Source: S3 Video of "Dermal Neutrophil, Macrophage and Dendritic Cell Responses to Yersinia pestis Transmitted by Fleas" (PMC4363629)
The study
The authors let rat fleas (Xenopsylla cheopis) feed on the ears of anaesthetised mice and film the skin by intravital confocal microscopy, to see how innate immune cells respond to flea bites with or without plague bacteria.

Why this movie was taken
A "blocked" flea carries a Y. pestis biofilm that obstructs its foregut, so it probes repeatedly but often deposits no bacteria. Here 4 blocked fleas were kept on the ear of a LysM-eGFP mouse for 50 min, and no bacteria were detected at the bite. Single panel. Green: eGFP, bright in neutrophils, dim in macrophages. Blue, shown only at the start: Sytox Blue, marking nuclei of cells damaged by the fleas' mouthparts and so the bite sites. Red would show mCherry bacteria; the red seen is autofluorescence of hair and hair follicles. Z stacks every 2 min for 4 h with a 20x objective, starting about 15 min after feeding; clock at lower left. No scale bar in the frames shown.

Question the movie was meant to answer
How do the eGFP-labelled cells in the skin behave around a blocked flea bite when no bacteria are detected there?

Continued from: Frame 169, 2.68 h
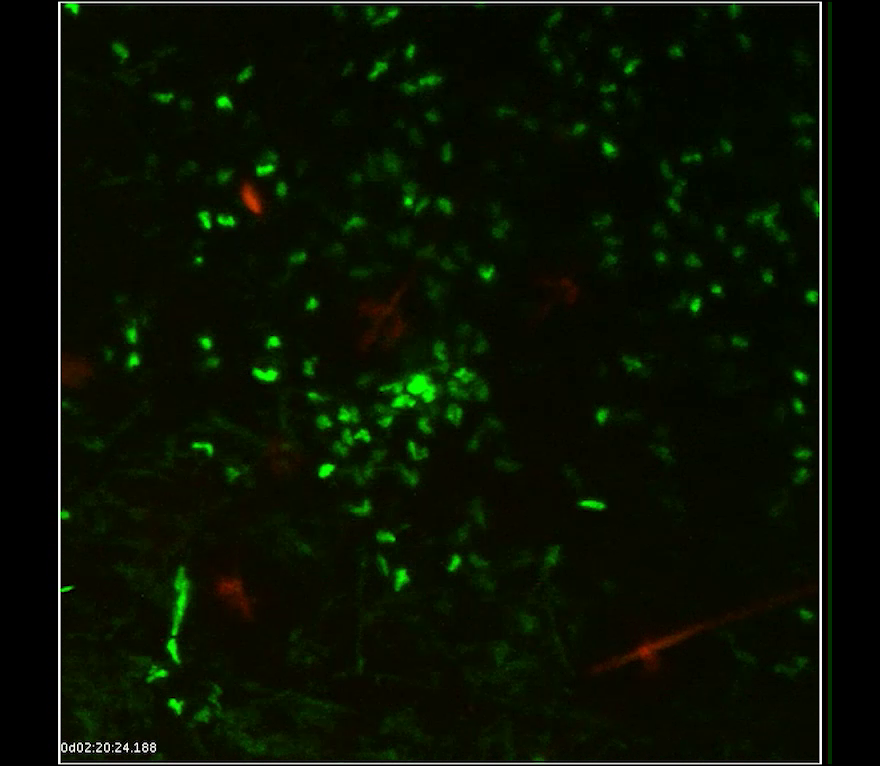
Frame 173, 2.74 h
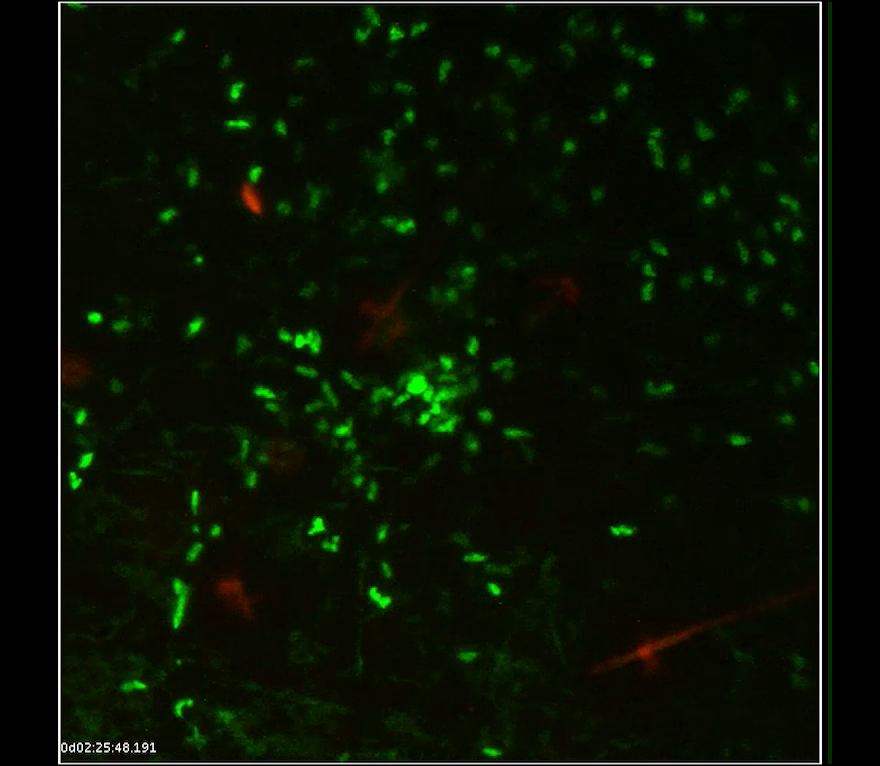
The neutrophils regroup around the arrested cell, so the separation in the last note was a lull in a hold that has now flickered for about 24 min. By 143 min on the movie's clock, narrow, flattened profiles are packed in layers against it, though movement during the stack may exaggerate the layering. By 146 min they have rearranged into a looser cluster, lying mostly to one side of that still-stationary cell. Repeated regrouping at one spot, over the compact Sytox patch, favours a persistent local cue from the damage or an adhesive site, without the steady growth expected of a sustained swarm.

On the old chain's side, neutrophils form a curved file at 143 min, separated from the cluster by a nearly empty gap. By 146 min the file has loosened, and elongated cells lie across that gap. Some have probably crawled toward the cluster, but individual paths are uncertain.

Beside the lower follicle, the rod shortens while separate cells line the route above it, though one cannot tell which way they are moving. No mCherry bacteria are evident.

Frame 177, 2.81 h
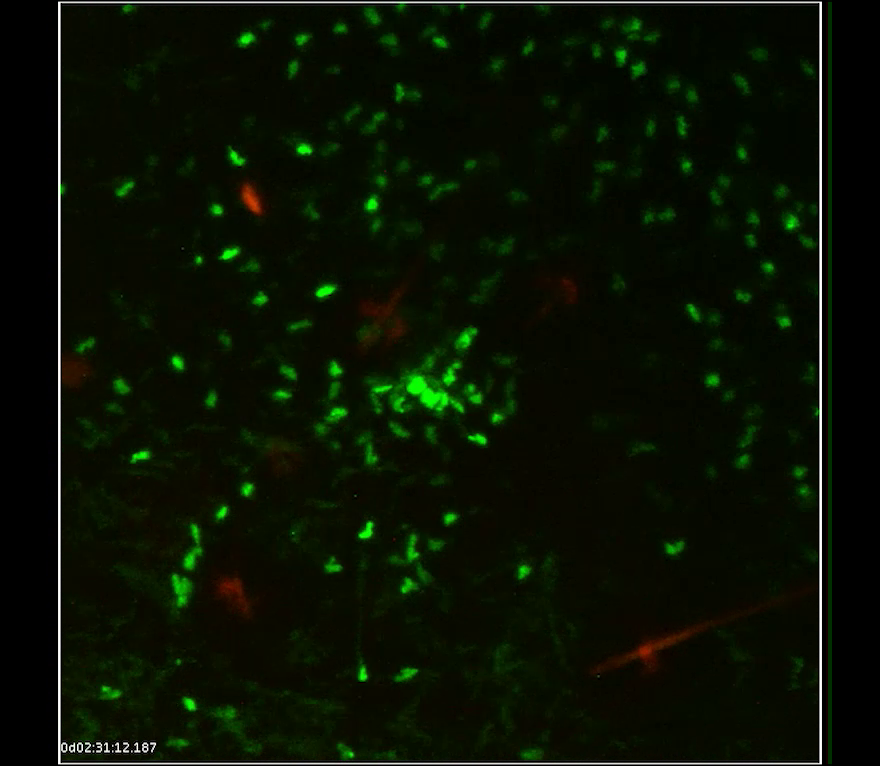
The hold on the neutrophils around the arrested cell tightens at its centre and now spans about 29 min. Over about 5.4 min by the movie's clock, a second, similarly bright body appears pressed against that cell at 148 min, where smaller cells lay before. It is still there at 151 min but looks lobed, so it is probably several neutrophils packed or overlapping in depth rather than one newly arrested cell. Around this pair, slender cells lie at several angles, some pointing toward it, and a short arm reaches up alongside the nearby follicle. These cells could be arriving or leaving. Bright contacts that last fit local attraction or shared adhesion, but the cluster remains small, so a sustained swarm is still not shown.

A separate small clump near the same follicle has dispersed by 148 min, so most contacts away from the core stay brief. Beside the lower follicle, the rod shortens into a clump, and by 151 min spaced cells continue the route and bend toward the centre again, supporting a fixed path. No mCherry bacteria are evident.

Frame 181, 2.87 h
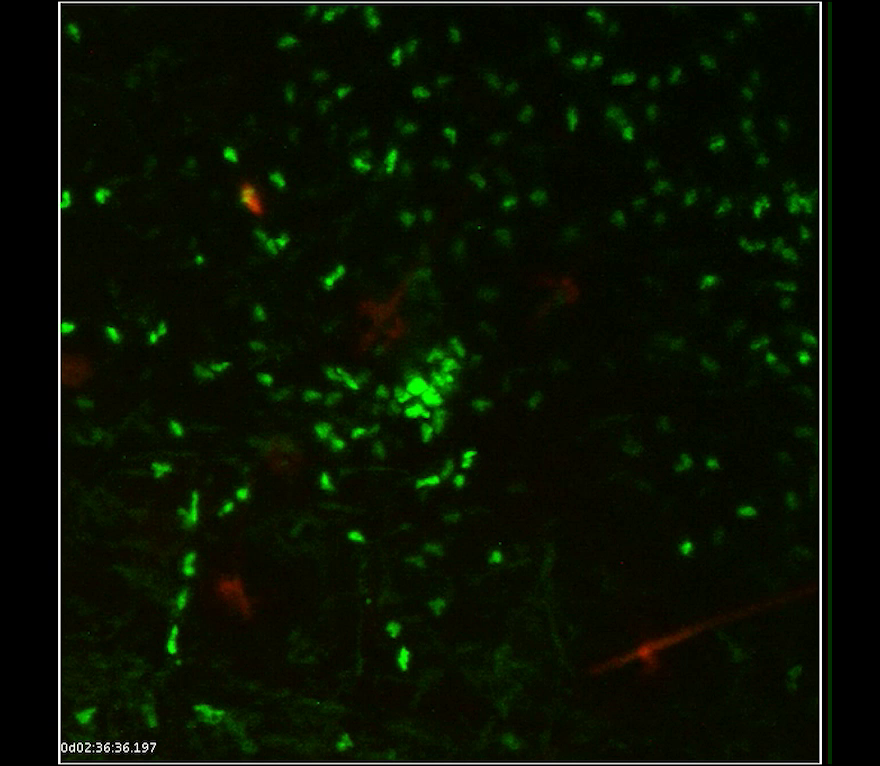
The neutrophils around the arrested cell exchange contacts and then draw into a more compact cluster, so the local hold now spans about 35 min. Over about 5.4 min by the movie's clock, the second bright body breaks up by 154 min into several narrow cells, some arcing around an unlabelled gap. By 157 min, plump, bright bodies press against the arrested cell again, so it alone persists while its partners rearrange or are replaced. Plump cells fill the arm toward the nearby follicle, but the side facing away from the lower-follicle route thins. This fits short-range attraction or adhesion, with packing of nearby cells rather than sustained swarm growth.

Beside the lower follicle, the clump spreads into a long, narrow line of spaced, elongated cells, supporting a confined path.

A neutrophil near the upper follicle comes to overlap its autofluorescence. That signal was already there, so the overlap is not evidence of bacterial uptake; no mCherry bacteria are evident.

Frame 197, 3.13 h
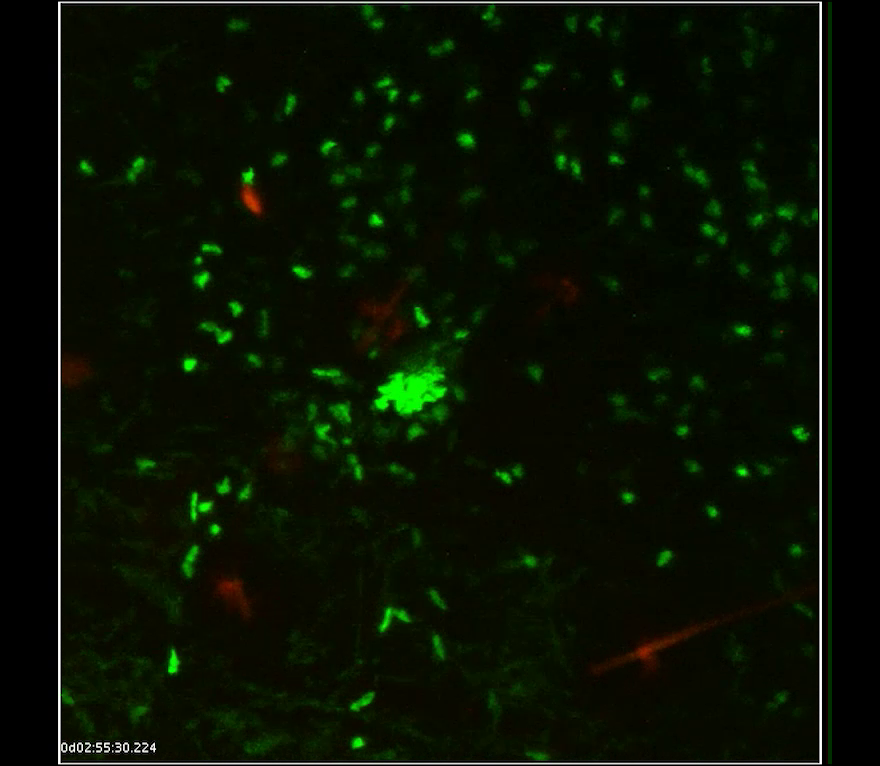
The neutrophils around the arrested cell now condense into a swarm-like cluster on the compact Sytox patch. Over about 19 min by the movie's clock, the core first spreads into side arms at about 165 min. It is compact again by 167 min, takes on more bright cells by 170 min, and by 175 min is a nearly continuous mass with lobed edges, in which the arrested cell can no longer be picked out. The continuous bright core nearly triples in area between 162 and 175 min, while separate neutrophils in the field stop increasing at roughly 110-125. The mass therefore probably grows by drawing in neighbours already in the dermis, perhaps through LTB4, rather than from a fresh wave of arrivals. The arm toward the nearby follicle has gone, probably partly into it.

Beside the lower follicle, neutrophils crowd the upper fork of the route while the lower stretch thins. The lowest elongated cell shifts down about two cell lengths between 167 and 175 min, if it is one cell, so movement there is not simply toward the bite. At the upper follicle, the overlapping cell moves off and leaves the autofluorescence unchanged. No mCherry bacteria are evident, so a bite without detected bacteria can apparently support this clustering.

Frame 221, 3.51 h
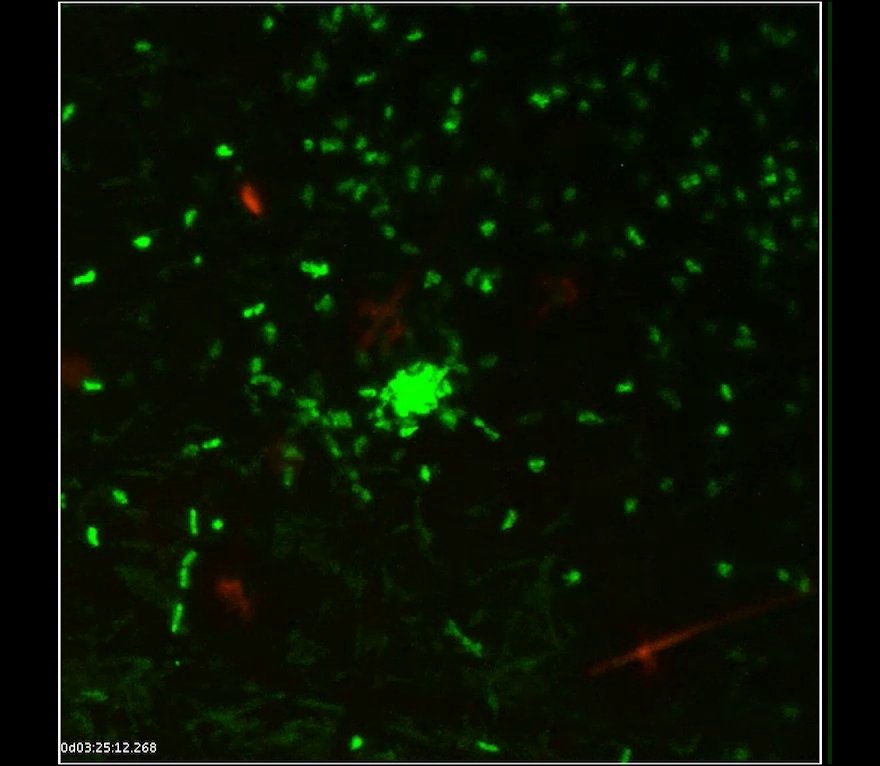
The neutrophil cluster has become a lasting structure rather than another brief gathering. It stays packed through every stack over about 30 min by the movie's clock. Its edge keeps changing: cells fringe it at about 181 min, short arms project at 200 min, and by 205 min the core is rounder and almost solid, with separate cells touching its rim. The core's projected area grows by only about a fifth, so this is mainly consolidation, probably with arrivals slightly exceeding departures, though growth in depth or in the saturated centre would be hidden.

Loose strings of neutrophils repeatedly form between the cluster and the lower-follicle route, suggesting local supply, while those farther out stay widespread. LTB4 relay fits, as does strong adhesion. Beside the lower follicle, a small rounded cell stays put from about 184 min without a lasting group of neighbours, so arrest alone does not seem enough to seed a cluster; unlike the cell at the bite, it lies on no Sytox patch. On the adjacent route the lowest elongated cell shifts up, down and up again by about two cell lengths, if it is one cell. This fits crawling back and forth in a narrow space, or a slow, reversing flow in a small vessel. No mCherry bacteria are evident.

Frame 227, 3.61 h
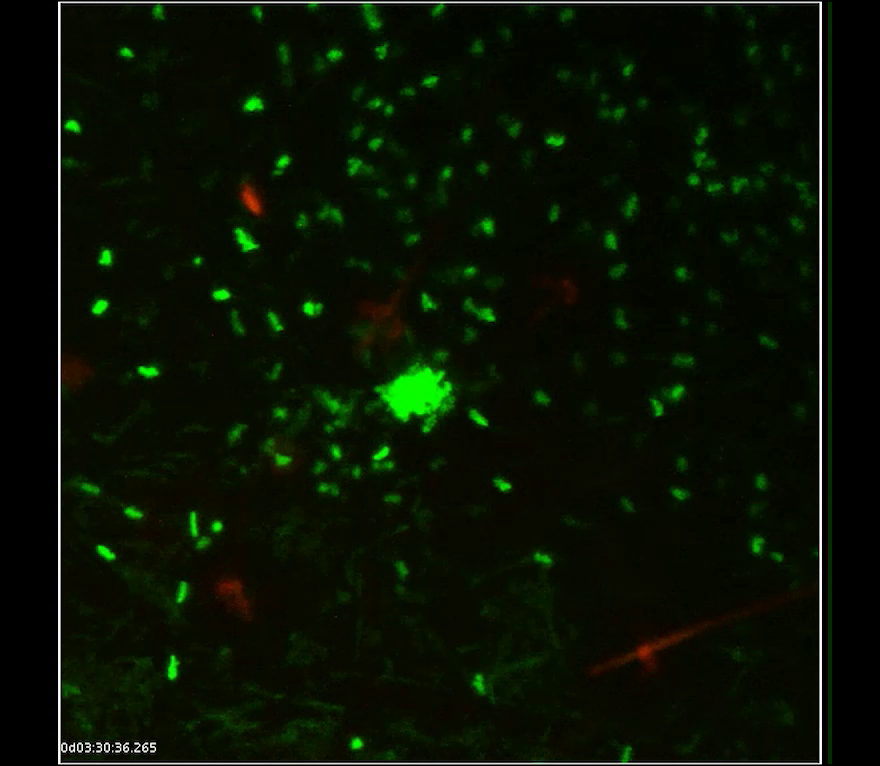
The neutrophil cluster is still consolidating, probably by absorbing cells at its edge. Over about 5.4 min by the movie's clock, separate cells and short arms still border the core at 208 min. By 211 min most have gone or merged with it, leaving one solid, slightly wider mass with a finely ragged rim. This fits short-range attraction or adhesion packing neighbours together, although crawling away and overlap in depth could contribute.

The loose strings on the lower-follicle side break into separate, partly dimmer neutrophils with a clearer gap beside the cluster. Supply from that side may be pausing, but other neutrophils remain widespread and keep moving.

Beside the lower follicle, the uppermost elongated cell holds its place next to the small arrested one, while the two below appear to shift stepwise down the route, away from the cluster. If these are the same cells, they are repeating the earlier back-and-forth movement. No mCherry bacteria are evident.

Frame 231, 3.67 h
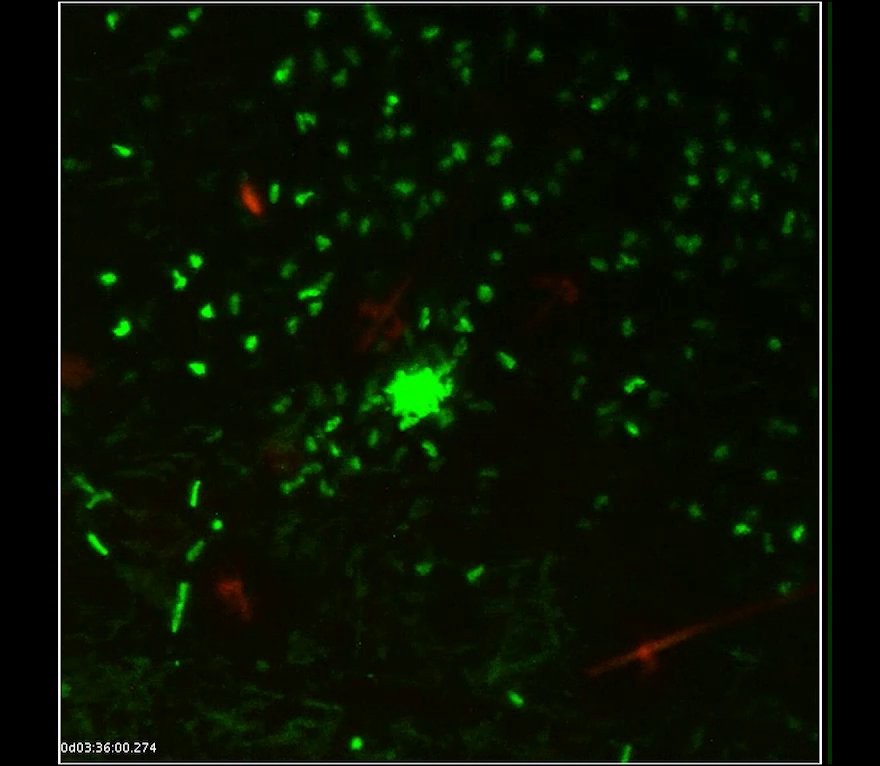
The neutrophil cluster holds its solid core while its edge takes up or releases cells again, so the merging of the last note did not become steady growth. Over about 5.4 min by the movie's clock, the core becomes angular and slightly narrower. By 216 min an arm joins it on the side facing away from the lower-follicle route, leading toward a few separate neutrophils that formed a loose row at 213 min. They are probably arriving along a second approach, though one stack cannot exclude departure. On the opposite side, several separate neutrophils again lie close to the core, weakening the suggestion that supply there was pausing.

Below the upper follicle, a few neutrophils meet closely at 213 min and separate by 216 min. Contact alone therefore does not start a cluster; sustained attraction or adhesion is probably needed.

Beside the lower follicle, neutrophils stretch into a file of rods. The uppermost shifts up by about its own length, and the lowest moves back up about two cell lengths, reversing its last descent, while the small arrested cell stays put. If these are the same cells, the route carries movement both ways rather than steady traffic toward or away from the cluster. No mCherry bacteria are evident.

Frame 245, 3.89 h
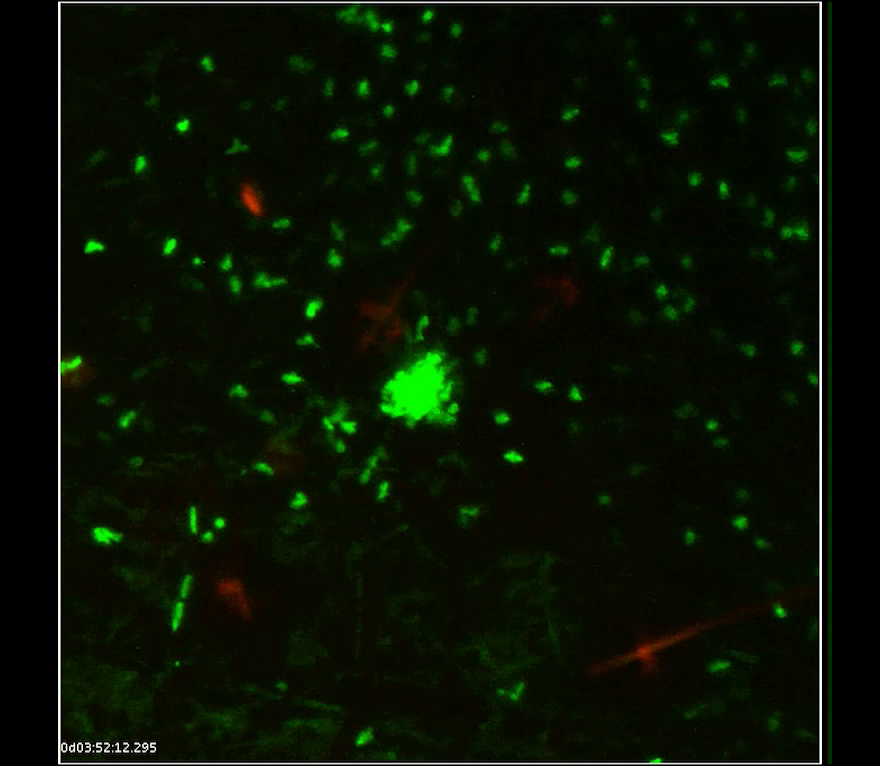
The neutrophil cluster keeps growing modestly. Over about 16 min by the movie's clock, its spiky core fills out into a broader, lobed mass about a fifth larger in projected area, mainly toward where the arm had been, so that arm's cells have probably been incorporated. This favours arrival over departure for that arm, though local spreading or depth overlap could contribute. Separate neutrophils elsewhere stay about as numerous, so the cluster grows without visibly draining the surrounding dermis.

On the lower-follicle side, neutrophils form a band reaching the core at about 219 min, then rearrange into curved files and small clumps. By 232 min fewer lie there, and a gap separates them from the mass. Some have probably joined and others crawled away, so supply seems intermittent. Relayed attraction, for example by LTB4, fits, as does adhesion.

Beside the lower follicle, the upper elongated neutrophil shifts down, partly back up, then down again, always near the arrested cell. If it is one cell, steady blood flow cannot be carrying it; it is crawling both ways or being nudged by a slow, reversing flow. No mCherry bacteria are evident.

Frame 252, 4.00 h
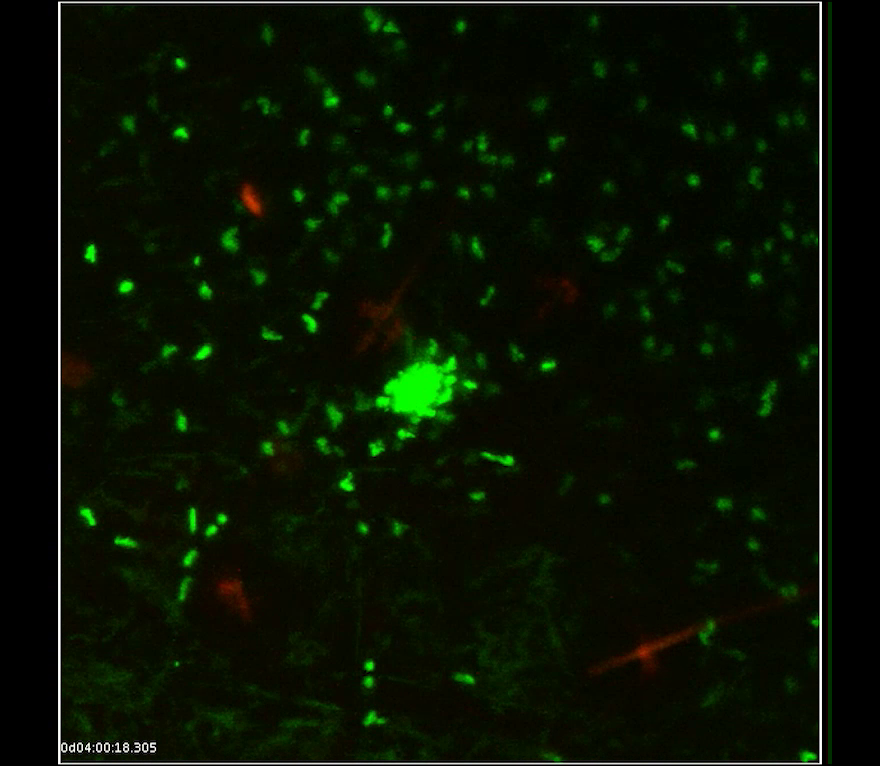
The neutrophil cluster persists to the end of the 4 h series, but it keeps exchanging cells at its edge rather than continuing to grow. Over about 8 min by the movie's clock, the broad mass first draws in to a slightly smaller core, while arms reach toward the nearby follicle and a short string of cells toward the lower-follicle side. By 240 min these have largely gone, separate bright cells stud the rim, mostly on the opposite side, and the mass is back to about its former size. A stable core with a labile rim fits continued local attraction or adhesion, with arrivals and departures near balance.

Below the cluster, three neutrophils now line up on the faint straight track that ran below the opening chain, where rounded cells stood in single file at the start. Its reuse supports a small vessel or other fixed channel. Beside the lower follicle, the upper elongated cell shifts up and back by less than its own length while the rods below it space out.

With no mCherry bacteria evident, the bite appears able to sustain widespread neutrophil recruitment and one local cluster, though undetected bacteria cannot be excluded.

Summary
Flea mouthparts damage dermal cells, and the injury, possibly with saliva, draws neutrophils in from blood vessels. Times follow the movie's clock. At the start, neutrophils are few and mostly packed in a branched chain, probably a small vessel, near Sytox-marked nuclei. By about 38 min the chain has loosened into separate cells, which spread mainly toward one compact Sytox patch near the central follicle. Others appear along a second route past two follicles. Separable neutrophils in the field rise from under 20 to about 110-125 by roughly 150 min, then level off.

From about 86 min one rounded neutrophil stays put on that compact patch while neighbours repeatedly gather and leave. Between about 165 and 175 min they condense into a solid, swarm-like cluster there, after recruitment across the field has levelled off. The cluster then grows slowly, exchanges cells at its rim and persists to 240 min. Local relay signalling, such as LTB4, or adhesion could sustain it.

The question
Neutrophils respond strongly even with no mCherry bacteria evident: they enter widely, crawl rapidly and form one lasting cluster at a damaged patch. The opening frame and 2.36 h frame show recruitment; 2.68 h shows loose gathering around the arrested cell; 3.13 h and 4.00 h show the stable cluster.

The movie answers clearly how neutrophils behave here, but only partly for all eGFP cells. The dim, probable macrophages largely keep the same network to the end where bright cells do not hide it; near the cluster they cannot be judged. In the study's companion movie of uninfected fleas (S1 Video), a lasting neutrophil cluster also forms beside Sytox-marked cells and leaked vascular dye, but with few scattered neutrophils. Another bite without transmission (S2 Video) recruits fewer and forms no comparable solid cluster. Clustering therefore does not need infected fleas, while its extent varies. In earlier work, naive mice showed only mild, limited neutrophil recruitment to uninfected flea bites (PMC4177749). Single movies with different numbers of fleas cannot separate damage, saliva, undetected bacteria or imaging effects.

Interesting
1. The cluster forms at one Sytox patch, the most compact, while the other marked patches gain none. Damage density, depth or local saliva may set a threshold. In zebrafish wounds, contact with necrotic tissue triggers the calcium signals that promote LTB4 synthesis in clustering neutrophils (PMC7372224). I am confident of the overlap in projection, less of the cause. Graded laser wounds, with or without injected saliva, could test it.

2. The arrested neutrophil precedes solid clustering by 80-90 min. It resembles the rounded, non-motile pioneers around which zebrafish swarms form (PMC8298094), or it may simply adhere where the cue is strongest. Confidence that it seeds the cluster is low. Another arrested cell, away from any marked damage, held no lasting neighbours, so arrest on damage may be what matters. Continuous death-dye imaging, ablation of arrested cells and LTB4-receptor blockade would help.

3. Neutrophils repeatedly refill the lower-follicle route, whose summed positions trace a narrow forked path, and single rods seem to shuttle both ways along it for over an hour. This suggests a fixed channel, inside or along a small vessel, with active crawling or slow, reversing flow but not steady flow. I am fairly sure of the shared path but unsure of its identity. Labelled endothelium and collagen imaging, with faster stacks, would resolve location and direction.

